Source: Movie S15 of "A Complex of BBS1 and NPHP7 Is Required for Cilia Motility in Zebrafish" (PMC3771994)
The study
The authors use injected morpholinos to lower bbs1, nphp7.2 or both in zebrafish embryos, and examine the pronephros (embryonic kidney), other organs and their cilia.

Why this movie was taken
It is a control for the single and combined knockdowns. The embryo received a standard control morpholino (0.3 mM, the same total dose as in the knockdowns); the methods say p53 morpholino was also injected in all embryos. It carries the transgene βact:Arl13b-GFP, which labels cilia in various organs with GFP, shown here in greyscale. The live embryo, 55 hours post-fertilization, is in agarose, and was treated with BDM to remove interfering signal from blood flow. One confocal view of the cloaca area, where the pronephric tubule ends; the paper does not name the other structures in view. Filmed at 30 frames per second and replayed in real time, so 60 frames cover about 2 s. No clock is printed. Scale bar 10 µm.

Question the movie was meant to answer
Do the pronephric cilia near the cloaca move in a control-injected embryo, and if so, how?

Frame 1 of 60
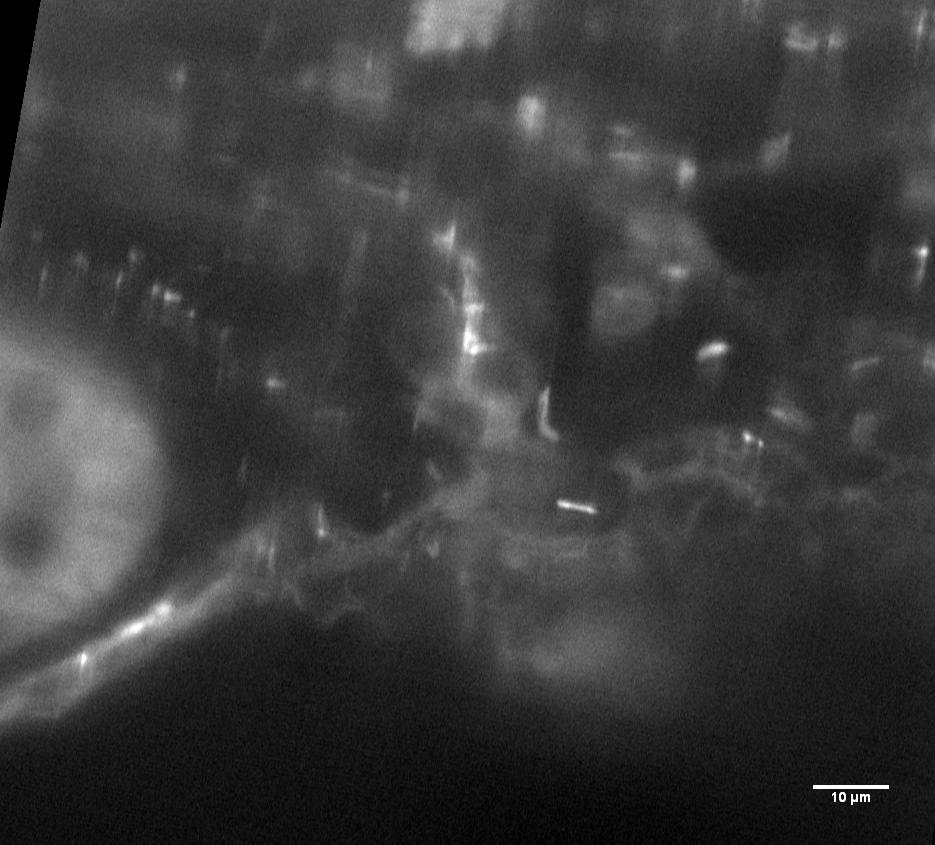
The system is the end of the embryonic kidney, where the pronephric tubules turn ventrally and empty at the cloaca. Their epithelial cells extend cilia into the lumen. From other zebrafish work, many of these are motile and beat to drive fluid toward the cloaca [PMC9844391], and when their beating loses its coordination the tubule dilates [PMC7112233]. Bbs1 acts in the BBSome, which carries membrane cargo in cilia, and nphp7.2 is a nephronophthisis-related gene. This control embryo sets the baseline for judging whether their loss alters ciliary movement.

Arl13b-GFP concentrates in ciliary membrane, so the short rods and points scattered through the tissue are probably cilia of several cell types, many of them perhaps immotile primary cilia. The large rounded body is probably the end of the yolk extension. The tubule should run dorsal to it and turn ventrally behind its end, so the steep bright column there is the best candidate for the distal pronephros, though a gut lumen could also lie nearby. The bright, elongated signal beneath the yolk is more likely in the body's surface layer. Cilia are therefore present, but one frame cannot show whether they beat. At about 33 ms per frame, a fast stroke would be blurred or undersampled, so its true frequency may be hard to recover.

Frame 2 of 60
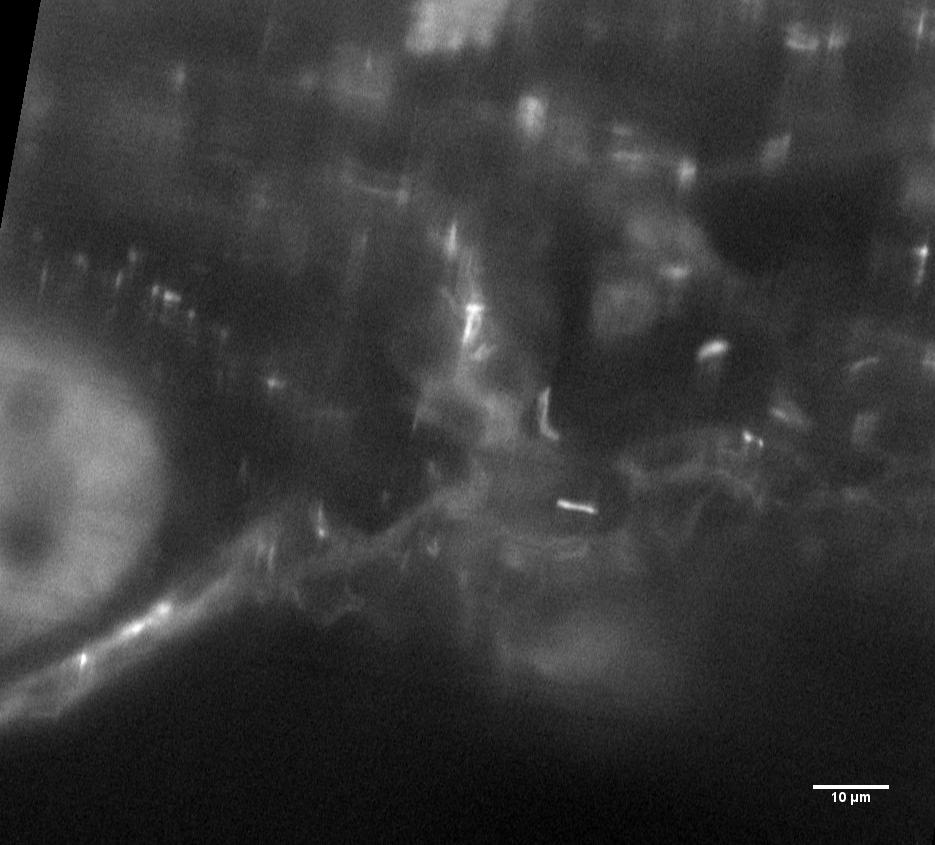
Cilia in the steep column behind the yolk are moving, which strengthens its claim to be the distal pronephric lumen. Within about 33 ms its upper cilium goes from a bent, wedge-like profile to a steep streak, and the bright group below is rearranged, its lower end now a separate oblique piece. A faint filament just dorsal and toward the yolk also seems to change its curve, perhaps marking the duct before it turns ventrally.

The straight rod and the bent cilium nearby keep their shape and place, as expected of immotile primary cilia, so tissue drift cannot explain the change. A short curved cilium farther caudal shifts by only about 0.1 µm, far less than the column's cilia. BDM acts on myosin and quiets the heart, whereas ciliary bending is driven by axonemal dynein, so active beating is the likely cause; passive displacement by fluid remains possible. The elongated signal beneath the yolk holds still, as expected of tissue outside the tubule. One interval gives neither beat frequency nor stroke direction.

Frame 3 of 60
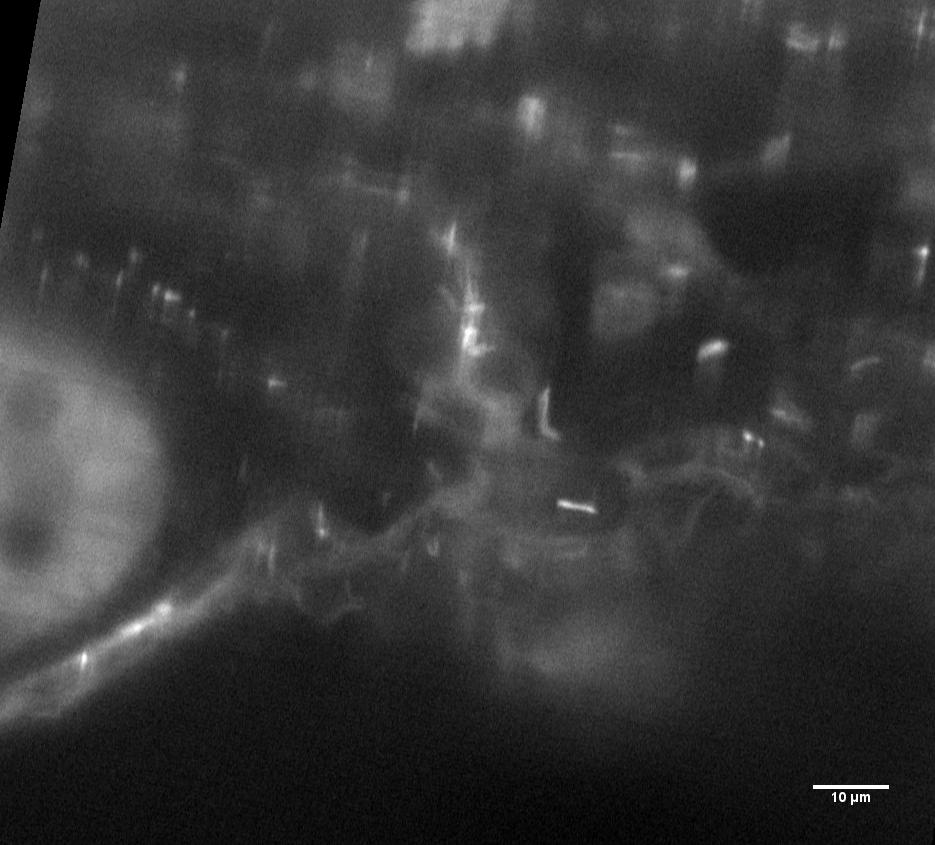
Cilia in the steep column keep changing shape. The upper one stays mainly a steep streak, with only a faint hook toward the yolk, well short of its open wedge in the first frame. Such partial, changing bends fit dynein-driven movement, although back-and-forth flow made by neighbouring cilia could also rock it.

In the group below, the bright rod has given way to a compact bright patch about 3 µm further ventral, now touching the oblique piece that had looked separate, while a short crosswise piece stays near the old upper end. This could be a bend moving along a cilium, or several cilia crossing differently within a narrow lumen; the frames cannot separate these. The beat may also complete one or more cycles between frames, so neither its frequency nor its direction is established. The isolated rod and bent cilium beside the column remain fixed, so the movement still belongs to the column's cilia.

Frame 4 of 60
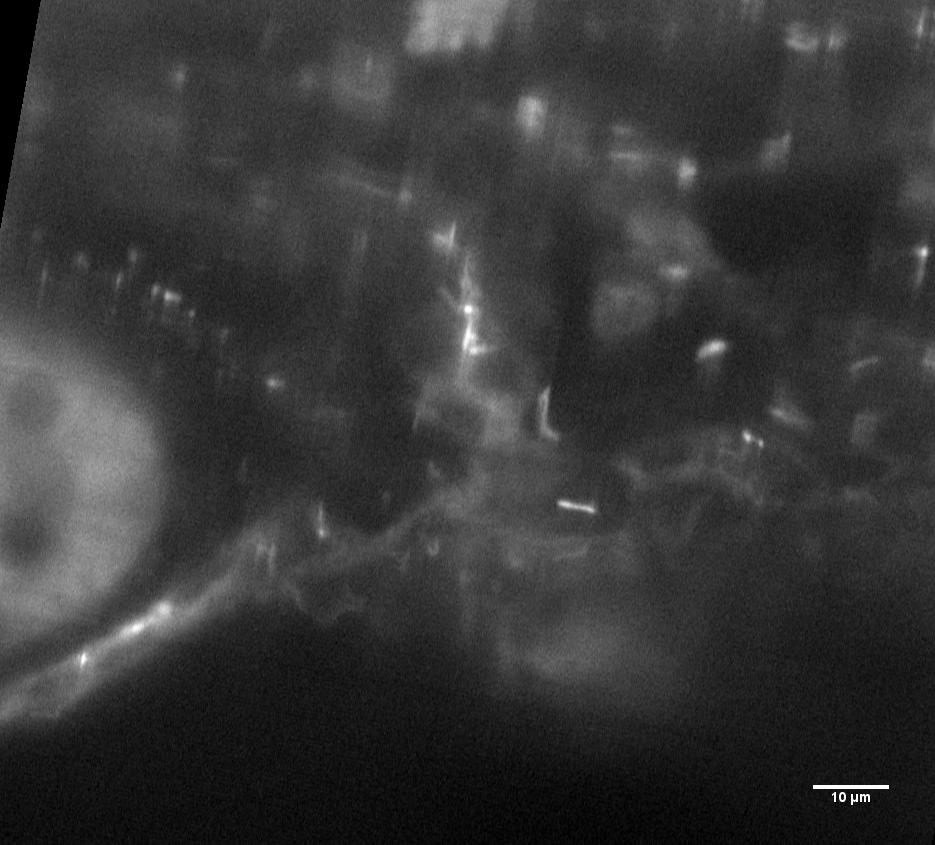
Cilia in the steep column go on bending from fixed places. The upper cilium's steep limb stays put while its other limb reaches farther toward the yolk, opening the small hook of the last frame into a wider wedge like that of frame 1. This suggests an anchored cilium whose free part swings repeatedly, though two overlapping cilia could look the same.

In the group below, the short crosswise piece has become a compact bright spot at the same level. A cilium bending toward or away from the viewer would do this, because its labelled membrane is then seen nearly end-on; if so, the beat is not confined to the image plane. The bright patch beneath has thinned to a slanted rod, while the oblique piece keeps its place. Neighbouring cilia thus change differently over one interval, which fits dynein-driven beating better than a shared push by fluid. The straight rod and bent cilium nearby remain still. Beat frequency and stroke direction remain unresolved.

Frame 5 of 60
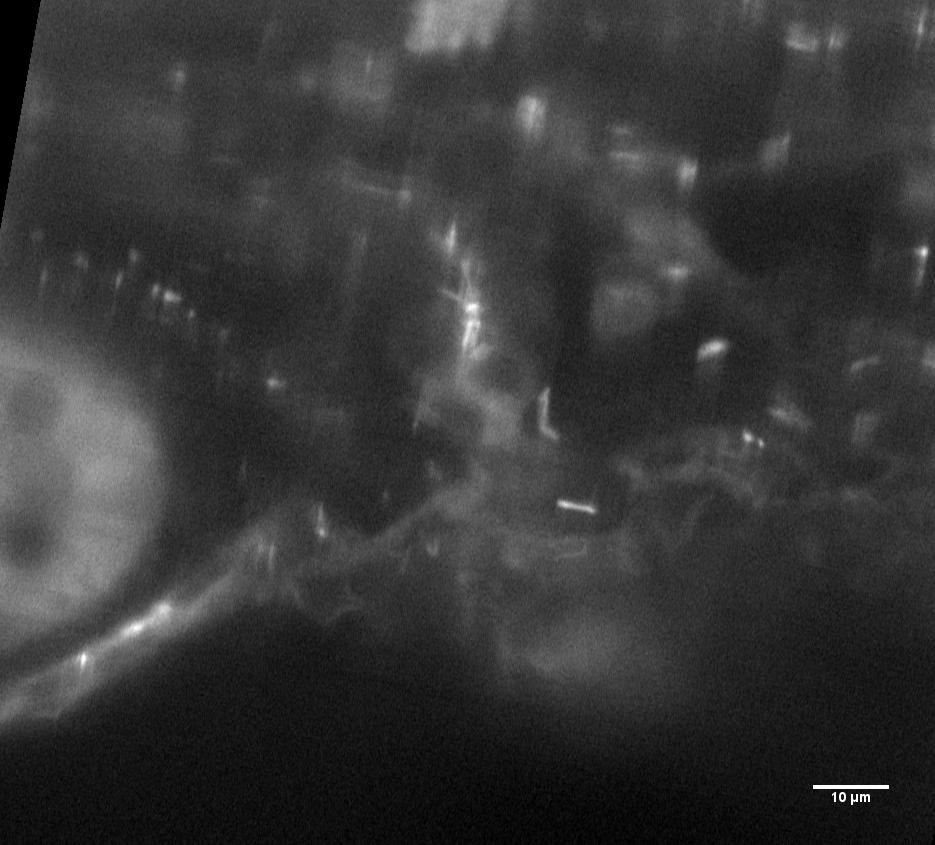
The column's cilia are still beating, and the upper one now hints at a rhythm. Its limb toward the yolk has folded away, leaving the steep streak of frame 2, so wedge then streak appears at frames 1-2 and again at 4-5. A repeat every three frames, about 100 ms, would look like 10 Hz, but sampling at 30 frames per second cannot distinguish that from 20 or 40 Hz, and one repeat is thin evidence.

In the group below, a faint side cilium pointing toward the yolk has swung to a flatter angle and brightened, while the end-on spot has widened into a crosswise piece again. The oblique piece at the bottom has dimmed and blurred, so it too probably moves, through or out of the focal plane. Dorsally, the faint filament changes curve while the spot at its end stays fixed, perhaps an anchored cilium bending in the duct upstream. The points along the yolk and the isolated rod and bent cilium stay still.

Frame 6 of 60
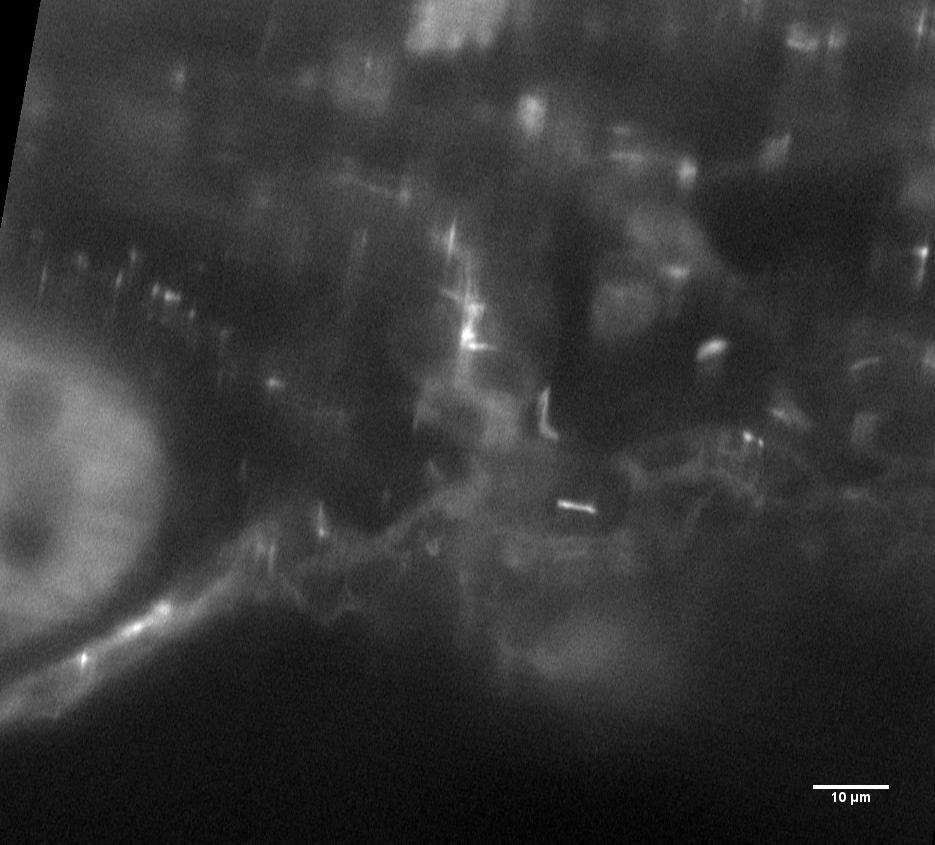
The lowest cilium of the group shows its own movement most clearly here. The oblique piece that had blurred last frame is now a sharp rod, about 4 µm long, lying almost straight across the column and pointing away from the yolk. It swung and returned to focus within 33 ms, supporting the idea that its stroke passes through the focal plane. Just above, the slanted rod has become a compact bright patch, while the crosswise piece has dimmed; either bends have shifted along these cilia or they overlap differently. The side cilium toward the yolk barely changes.

The upper cilium remains a steep streak, thinner and sharper, with only faint haze toward the yolk. Its yolkward signal is about as weak as in frame 3, so it still fits the suggested three-frame rhythm, although two closed positions in a row test that rhythm only weakly. The dorsal filament again changes curve from its nearly fixed spot, consistent with an anchored, bending cilium. Isolated cilia nearby stay still.

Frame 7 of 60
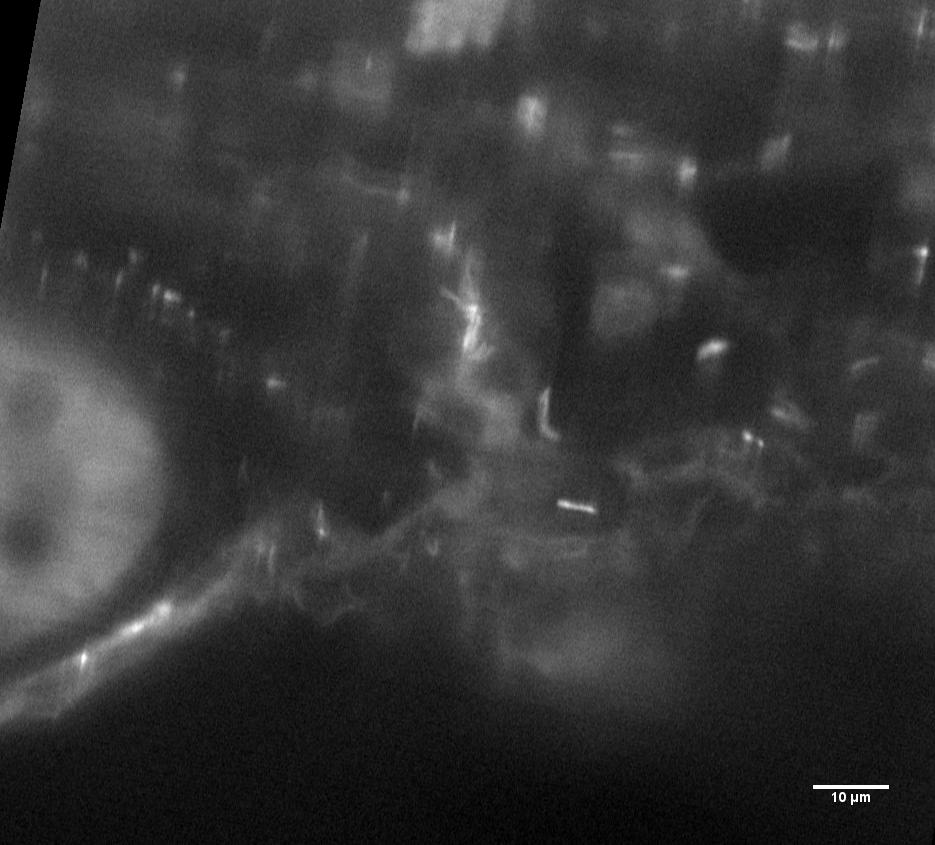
The upper cilium swings back toward the yolk, supporting the three-frame rhythm. Beside its shortened steep limb, a bright, compact patch replaces the faint haze of the last frame. A yolkward limb has now stood out at frames 1, 4 and 7, with a streak or only a faint hook in the frames between. The shapes are not identical, though, so the repeat is only approximate and could still be an alias of a faster beat.

The lowest cilium, sharp and crosswise a frame ago, has become a blurred fan angled dorsally away from the yolk. It probably swept through part of its stroke during the exposure, although several overlapping cilia could look similar. Above it, the bright patch and crosswise piece give way to a continuous slanted strand about 6 µm long, while the side cilium steepens slightly. These unequal changes again favour individually beating cilia over a shared fluid push. The bent cilium and straight rod outside the column remain still.

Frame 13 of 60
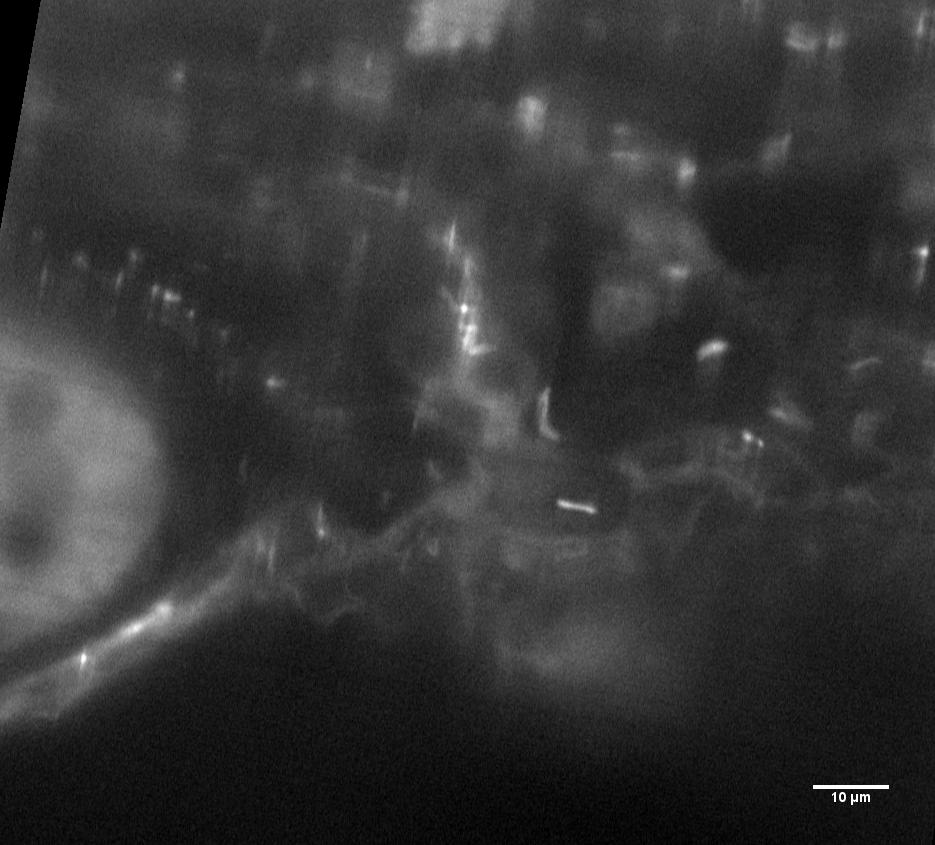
The column's cilia remain in sustained beating: about 200 ms on, the same cilia occupy the same sites and pass through the same shapes, with no sign of stalling. The upper cilium swings yolkward at frames 10 and 11, then is a steep streak at 12 and 13. A strict three-frame cycle would have put it yolkward at 13, so its rhythm slips. An apparent repeat slightly longer than three frames, probably an alias of a faster beat, fits better.

The lowest cilium instead alternates between a blurred, dorsally angled fan at frames 10 and 12 and a sharp crosswise rod at 11 and 13. The dorsal filament tightens and relaxes its curve on neither schedule, always bowed the same way. Neighbours therefore sample differently, implying different frequencies or phases, as expected if each axoneme's dyneins drive its own beat. Fainter movement also shows farther rostrally, dorsal to the yolk, in line with the filament. This suggests that the beating cilia line a tubule that bends down into the column. The isolated rod and bent cilium stay fixed, consistent with immotile primary cilia.

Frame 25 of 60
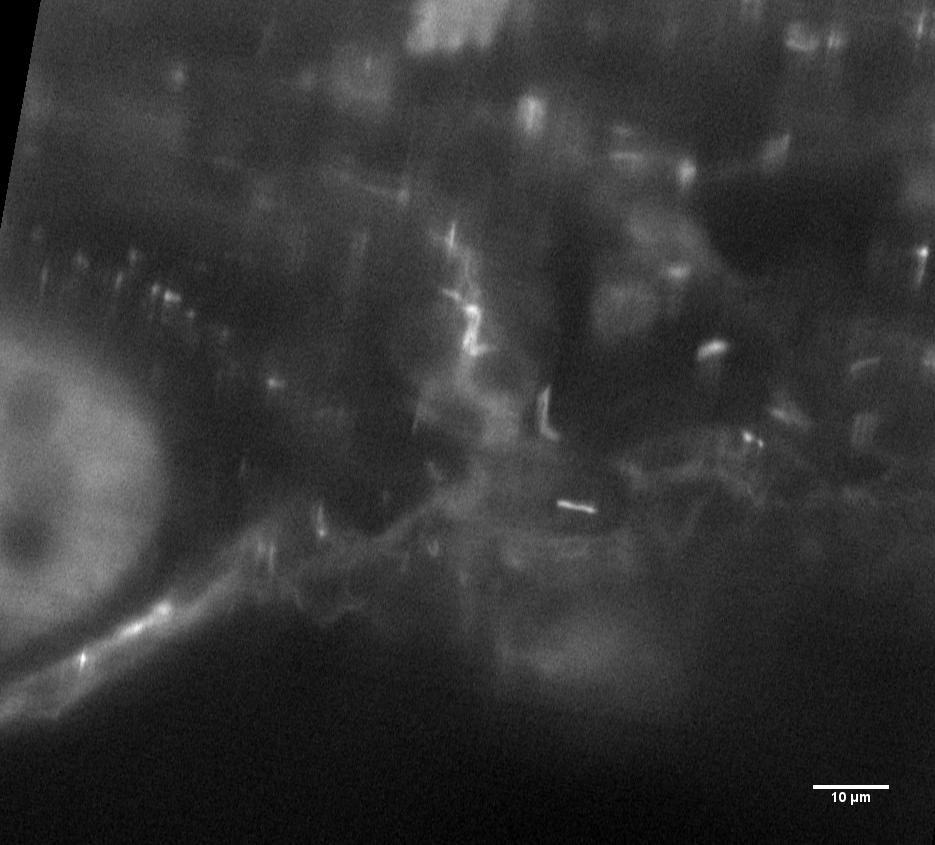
The column's cilia keep beating with no lasting change over these 400 ms. The labelled cluster keeps its place and narrow extent, and its cilia still swing about the same sites, with no stalled member. That argues for continuous dynein-driven beating rather than a brief twitch or a passing pulse of fluid, and gives a steady control baseline. The faint patches dorsal to the yolk keep flickering too, so motile cilia probably continue up the tubule from the column.

The upper cilium reaches yolkward at frame 22, draws in at 23, and is mainly a steep streak at 24, with only a faint yolkward limb at 25. The lowest cilium goes from a crosswise rod at 23 to a blurred fan at 24 and back at 25, so its near two-frame alternation persists. Its apparent rhythm could stand for several faster beats, and frames 6 and 7 had the opposite order, so its repeat is not exactly two frames. The side cilium becomes flatter and brighter from 23 to 25. The rod and bent cilium outside the column remain still.

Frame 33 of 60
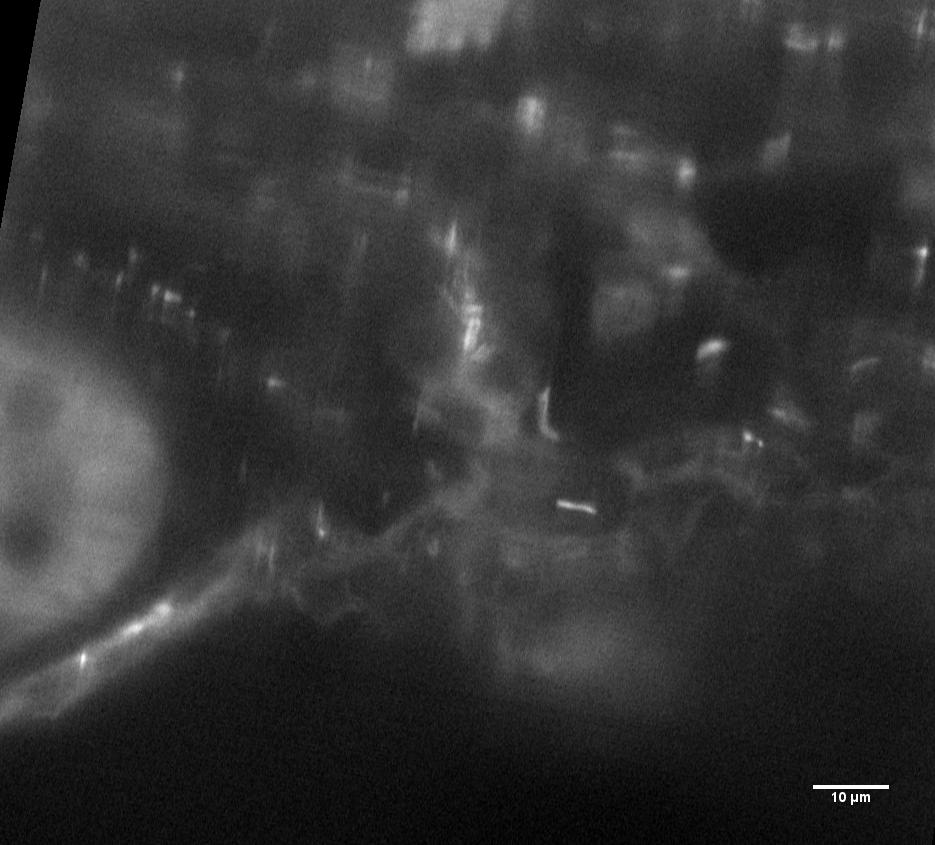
The column's cilia continue the same sustained beating: after about 270 ms each still swings about its own site, none has stalled, and the band they occupy looks no wider. The lumen itself is not labelled.

The upper cilium reaches yolkward at frames 27, 30 and 32 and is mainly a steep streak at 31 and 33. One spacing of two frames after one of three is a single early swing, too little to show that its rhythm has changed. Slight unevenness in the beat, or sampling a faster beat at different points in its stroke, could both produce it. The lowest cilium tilts from a crosswise rod at 30 to a blurred, dorsally angled fan at 33, so its alternation is not strictly two-frame either. The side cilium is steeper and fainter in this cycle than at 25.

These separate timings favour individual axonemal beats over one shared rhythm. The rod and bent cilium outside remain still.

